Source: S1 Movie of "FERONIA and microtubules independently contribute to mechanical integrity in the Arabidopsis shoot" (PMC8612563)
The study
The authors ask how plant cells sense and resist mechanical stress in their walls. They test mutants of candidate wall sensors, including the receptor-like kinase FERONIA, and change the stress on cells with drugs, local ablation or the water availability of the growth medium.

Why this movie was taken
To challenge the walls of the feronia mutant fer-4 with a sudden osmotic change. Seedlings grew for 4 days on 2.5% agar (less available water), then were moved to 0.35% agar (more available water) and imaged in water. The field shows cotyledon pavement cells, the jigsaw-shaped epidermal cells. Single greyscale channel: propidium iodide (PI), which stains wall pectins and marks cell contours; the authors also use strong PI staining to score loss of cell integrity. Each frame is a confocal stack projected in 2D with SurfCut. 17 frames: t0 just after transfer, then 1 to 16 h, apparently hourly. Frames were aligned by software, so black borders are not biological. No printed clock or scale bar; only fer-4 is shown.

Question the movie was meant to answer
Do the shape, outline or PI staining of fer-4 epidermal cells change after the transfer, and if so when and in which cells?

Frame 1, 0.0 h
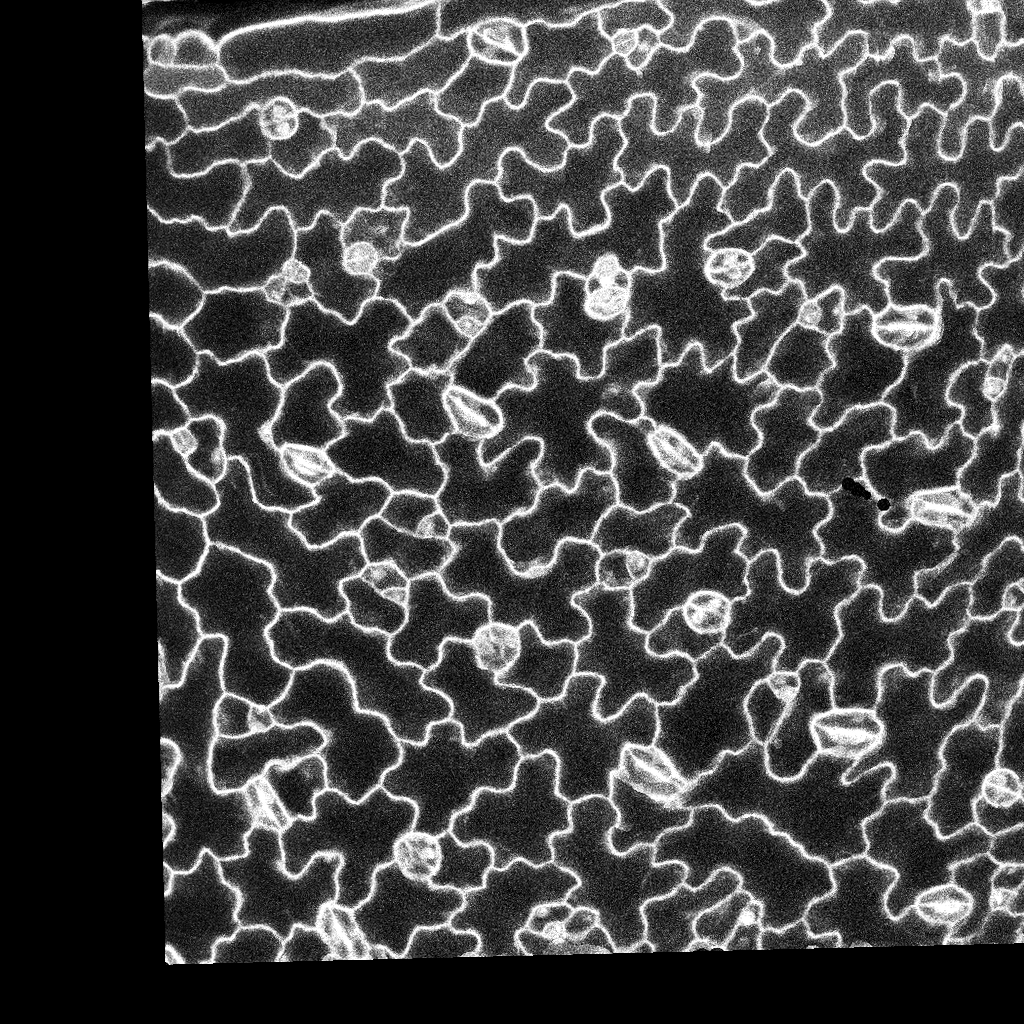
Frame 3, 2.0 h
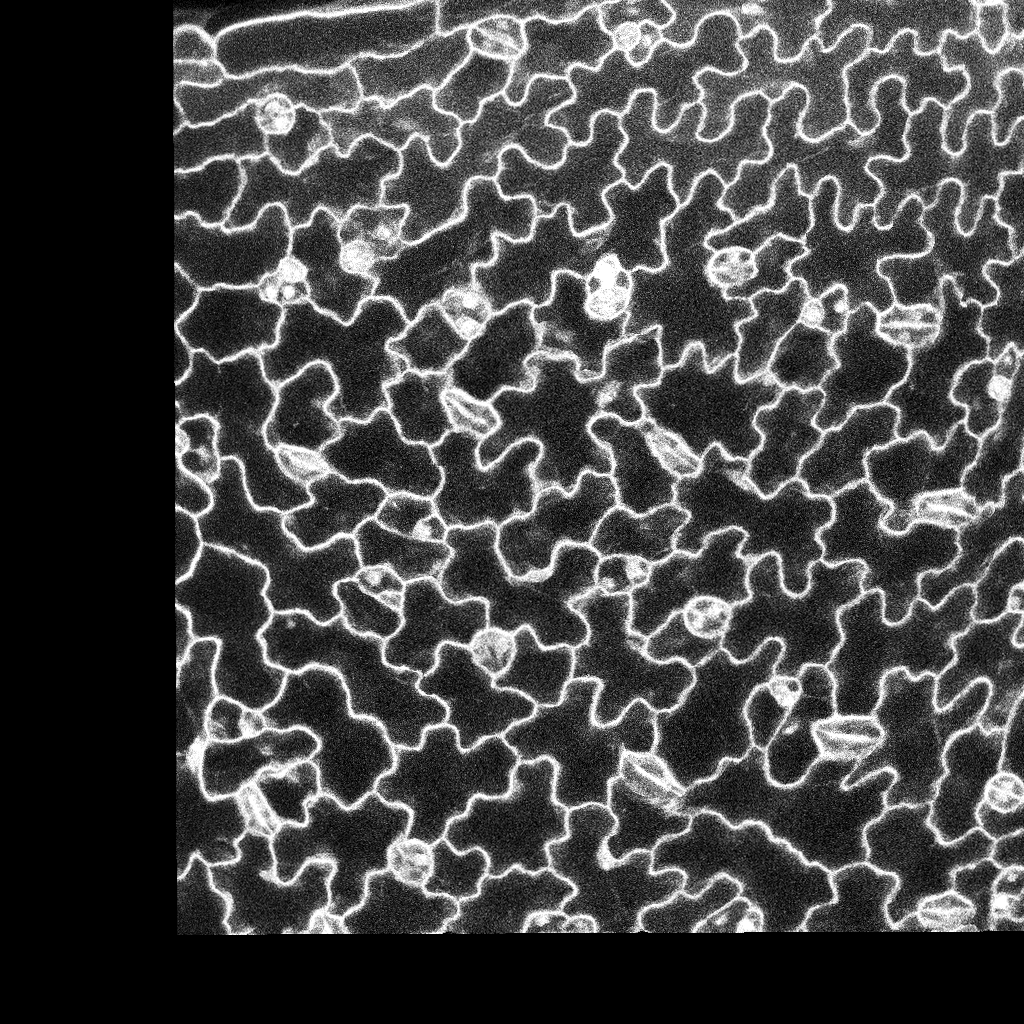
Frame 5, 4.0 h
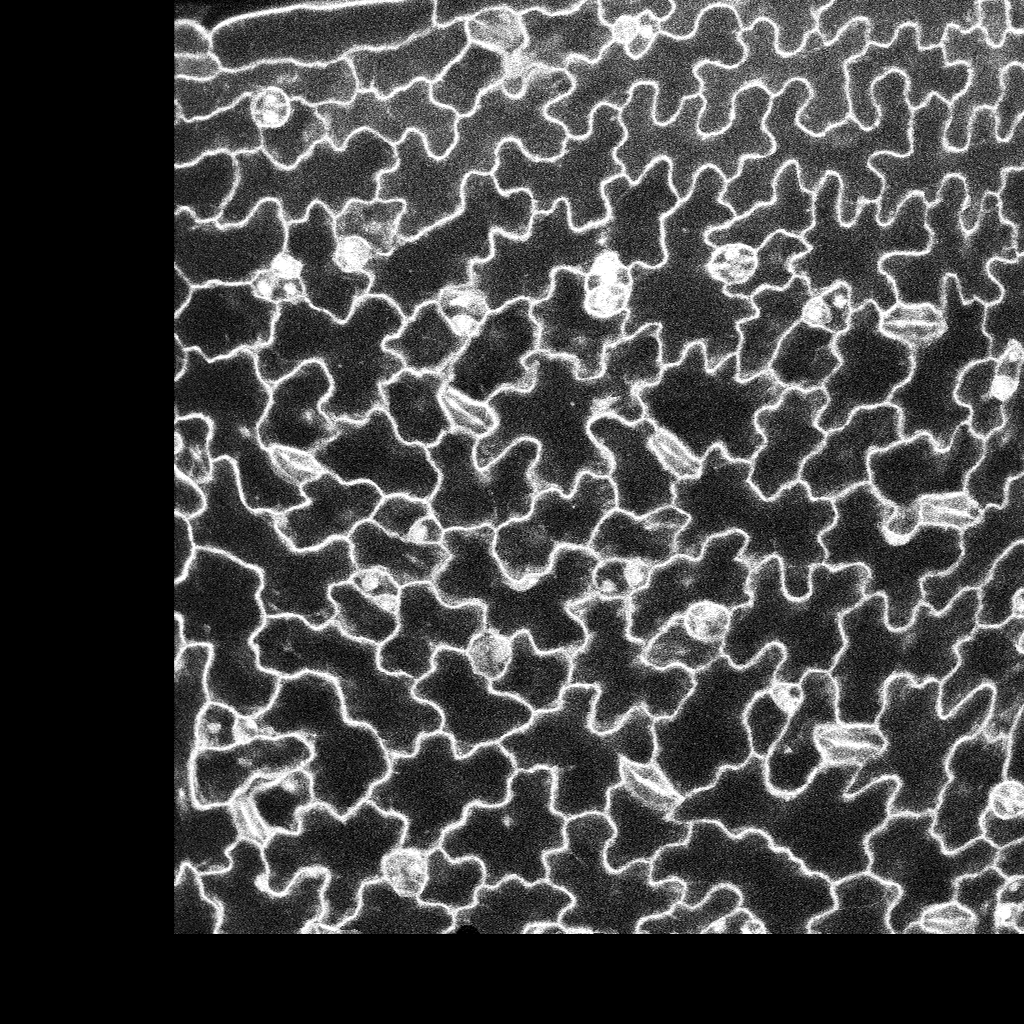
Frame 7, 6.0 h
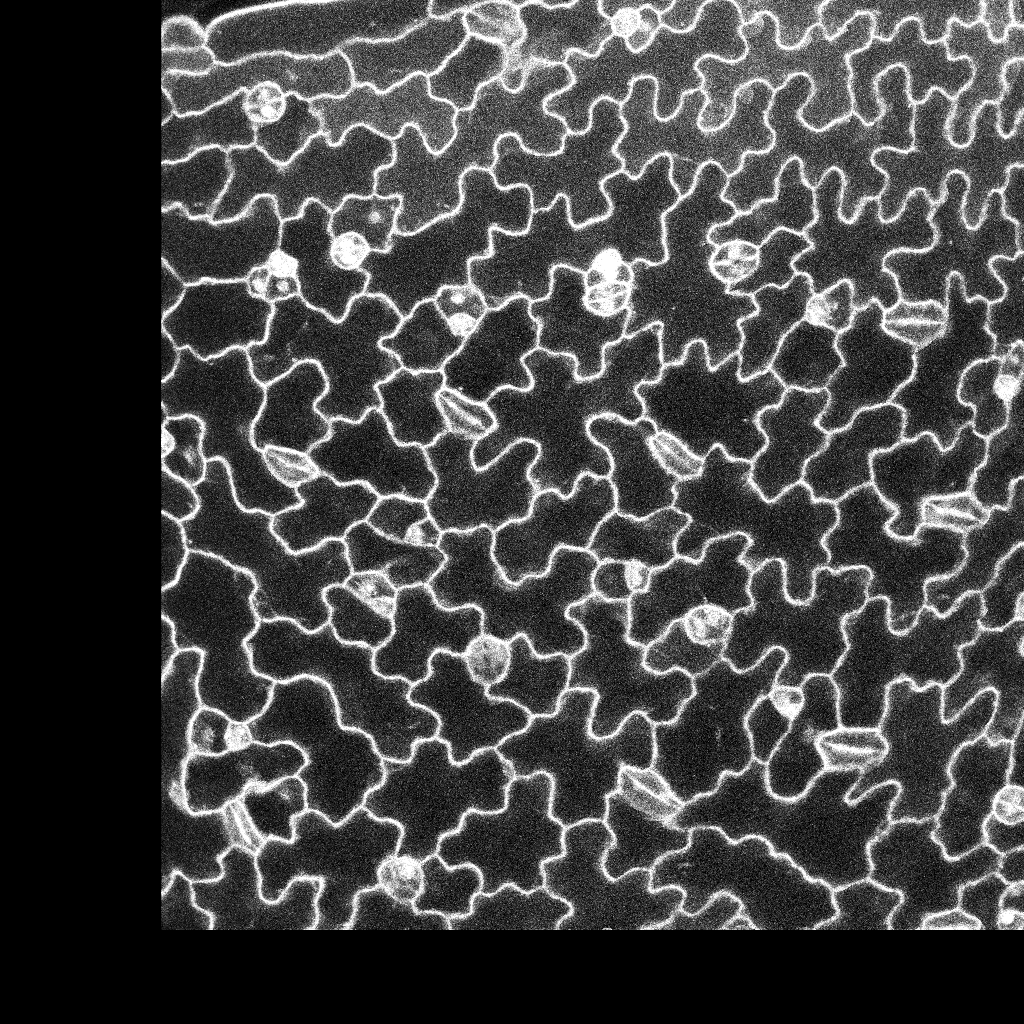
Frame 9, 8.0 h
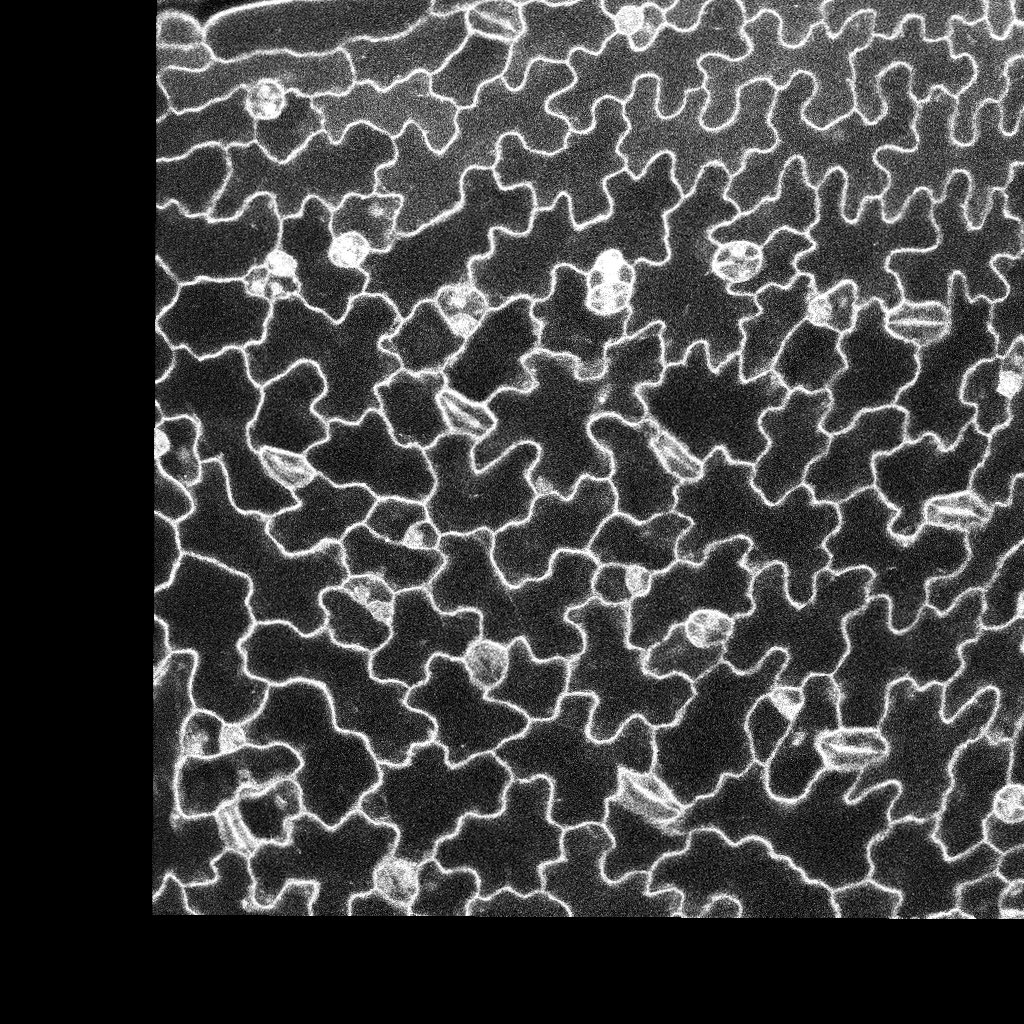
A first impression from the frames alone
Cells fail after the fastest expansion is over, not during it. Frames: projected area grows fastest in the first five hours and more slowly by the end, yet no pavement cell fills before the 10 to 11 h interval and failures continue to 16 h. Established knowledge: osmotic water entry into cells is usually fast compared with ten hours. Inference: failure does not track the initial swelling, so it fits accumulated wall creep or fatigue, slow loss of wall repair, or a delayed death programme better than immediate bursting. Long PI and laser exposure would produce a similar delay.

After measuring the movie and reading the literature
Mutant leaf cells fail late, often still growing
In one feronia mutant cotyledon moved to wetter medium, 6 of roughly 110 jigsaw-shaped surface cells failed, none seen before 10 to 11 hours, and for 3 of the 5 that could be followed the surrounding tissue was growing at least as fast just before failure as in the first five hours, so lateness is real but growth was not clearly over and the cause is untested.

The tests that would decide the cause, namely wild type, no transfer, sparse imaging and turgor measurement, do not exist for this movie, and it shows one field of one fer-4 cotyledon. What follows is therefore about timing, not mechanism.

The delay is real in this field. Of roughly 110 pavement cells, six fail, none seen before 10 h: two between 10 and 11 h, one bright at 12 h, two between 14 and 15 h, one between 15 and 16 h. One of them was out of view for most of the first 10 h. The onset can be read from the clock printed on S5 Fig, and stained stomatal-lineage cells show that dye was present from the start.

The second half of the claim, that fast expansion was over, is not established. Tissue growth averaged 1.70 %/h in hours 0-5, dipped to 0.93, recovered to 1.57 in hours 8-12 and fell to 0.71. Around the five measurable failing cells, the last three hours before failure were as fast as or faster than the first five in three and slower in two. With failing cells masked, the left part, home to four of six failures, sped up from 1.74 to 2.35 %/h, while the right part slowed from 1.60 to 1.16. In the reader's favour, the fastest single hour was 4-5 h and the last three failures came as the sheet slowed. Projected area on a domed, tilted cotyledon could distort these rates.

Growth rate alone does not set the timing, since about 71% of recorded growth passed without a failure; constant risk is also disfavoured, but both tests assume independent events. Accumulated strain does not do better: failing cells were within the control range. In five of six cells stain begins at lobe ends around a dark interior, which I infer to be membrane leakage before vacuole collapse.

A slow outcome is not surprising. Verger et al. followed qua1 cell separation every 12 h after a similar transfer and found epidermal turgor little changed by immersion medium in the short term. The source paper says cells burst 'in the hours following the transfer'. What is left as new is only the growth measurement beside the failure times.

Commitment: delayed loss of integrity in a weak-walled, still-growing epidermis, about 0.45; imaging stress, 0.30; regulated death, 0.12; slow osmotic delivery, 0.10. Creep, fatigue and failed repair are not separable here.

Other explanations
1. Damage from imaging, PI or immersion accumulated over 17 stacks, about 0.30. For: one stained sample scanned hourly for 16 h; predicts late failure; no unimaged control shown. Against: about 100 of 110 pavement cells survive in the same field; fer-4 cells burst on 0.7% agar in single-time-point images while Col-0 does not. The timing itself remains untested.

2. Regulated death rather than rupture, about 0.12. For: staining order (my reading); a review reports that blocking ABA synthesis (aba2) rescues fer-4 salt-induced death. Against: different stress; no death marker; agar rescue favours mechanics.

3. Slow delivery of the osmotic change, so failures are not late relative to the effective stress, about 0.10. For: growth rebounds at 8-12 h after a 5-8 h dip, strongest at left where 4 of 6 failures lie, also with failing cells masked; little short-term effect of immersion on turgor in qua1 and wild type. Against: turgor unmeasured; in the right part the rebound stays below the early rate; it may be partly tilt or flattening of a domed cotyledon.

4. Failure directly follows expansion rate, about 0.03. Against: 0 of 6 failures seen in the first 10 h despite the fast first five hours; p 0.0006-0.007 for 6 to 4 independent events.

Field drift explains the apparent lateness of C only (1 of 6).

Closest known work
Nearest: PMC8612563 (opened; source): the same cells and times are displayed in S5 Fig. Left as new: only the hourly growth measurement beside failure times, in one field.
PMC5963923 (passages opened; Verger et al. 2018): qua1-1 cotyledons moved from 2.5% to 1% agar, imaged in water every 12 h up to 72 h, progressive separation. Same logic and slow damage; differs in mutant, failure mode and sampling.
PMC9270968 (passages opened): cites Feng et al. 2018 for fer-4 root-cell swelling and bursting under salt. PMC5894116 (Feng et al. 2018) could not be opened; whether that bursting is delayed was not checked.
PMC8998941 (passages opened; review): fer-4 salt-induced death depends on ABA synthesis.
PMC13371910 (passages opened): Marchantia fer-2, no cell death at 1 or 8 h, present later; different species, no such osmotic step.

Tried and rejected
Accumulated-strain threshold: came out against (5 measurable failing cells lie within the control range). My own stronger wording that growth was undiminished at failure: narrowed, because 2 of 5 cells had slowed and the right part slowed. Contamination of left growth by dying cells: tested by masking, rebound remains. Registration scaling as the source of growth: only a rough check by eye of stomatal spacing in raw S5 panels A and Q, not a measurement. Watershed cell areas: unreliable (basins merge and split). The apparent shrinkage of B at death was rejected because segmentation leaves out its bright lobe wedge; negative local strains at death intervals may be matching errors. Bright small cells before 10 h are stomatal-lineage cells, mostly bright at t0. Literature searches found no closer report of delayed feronia bursting after hypo-osmotic transfer.

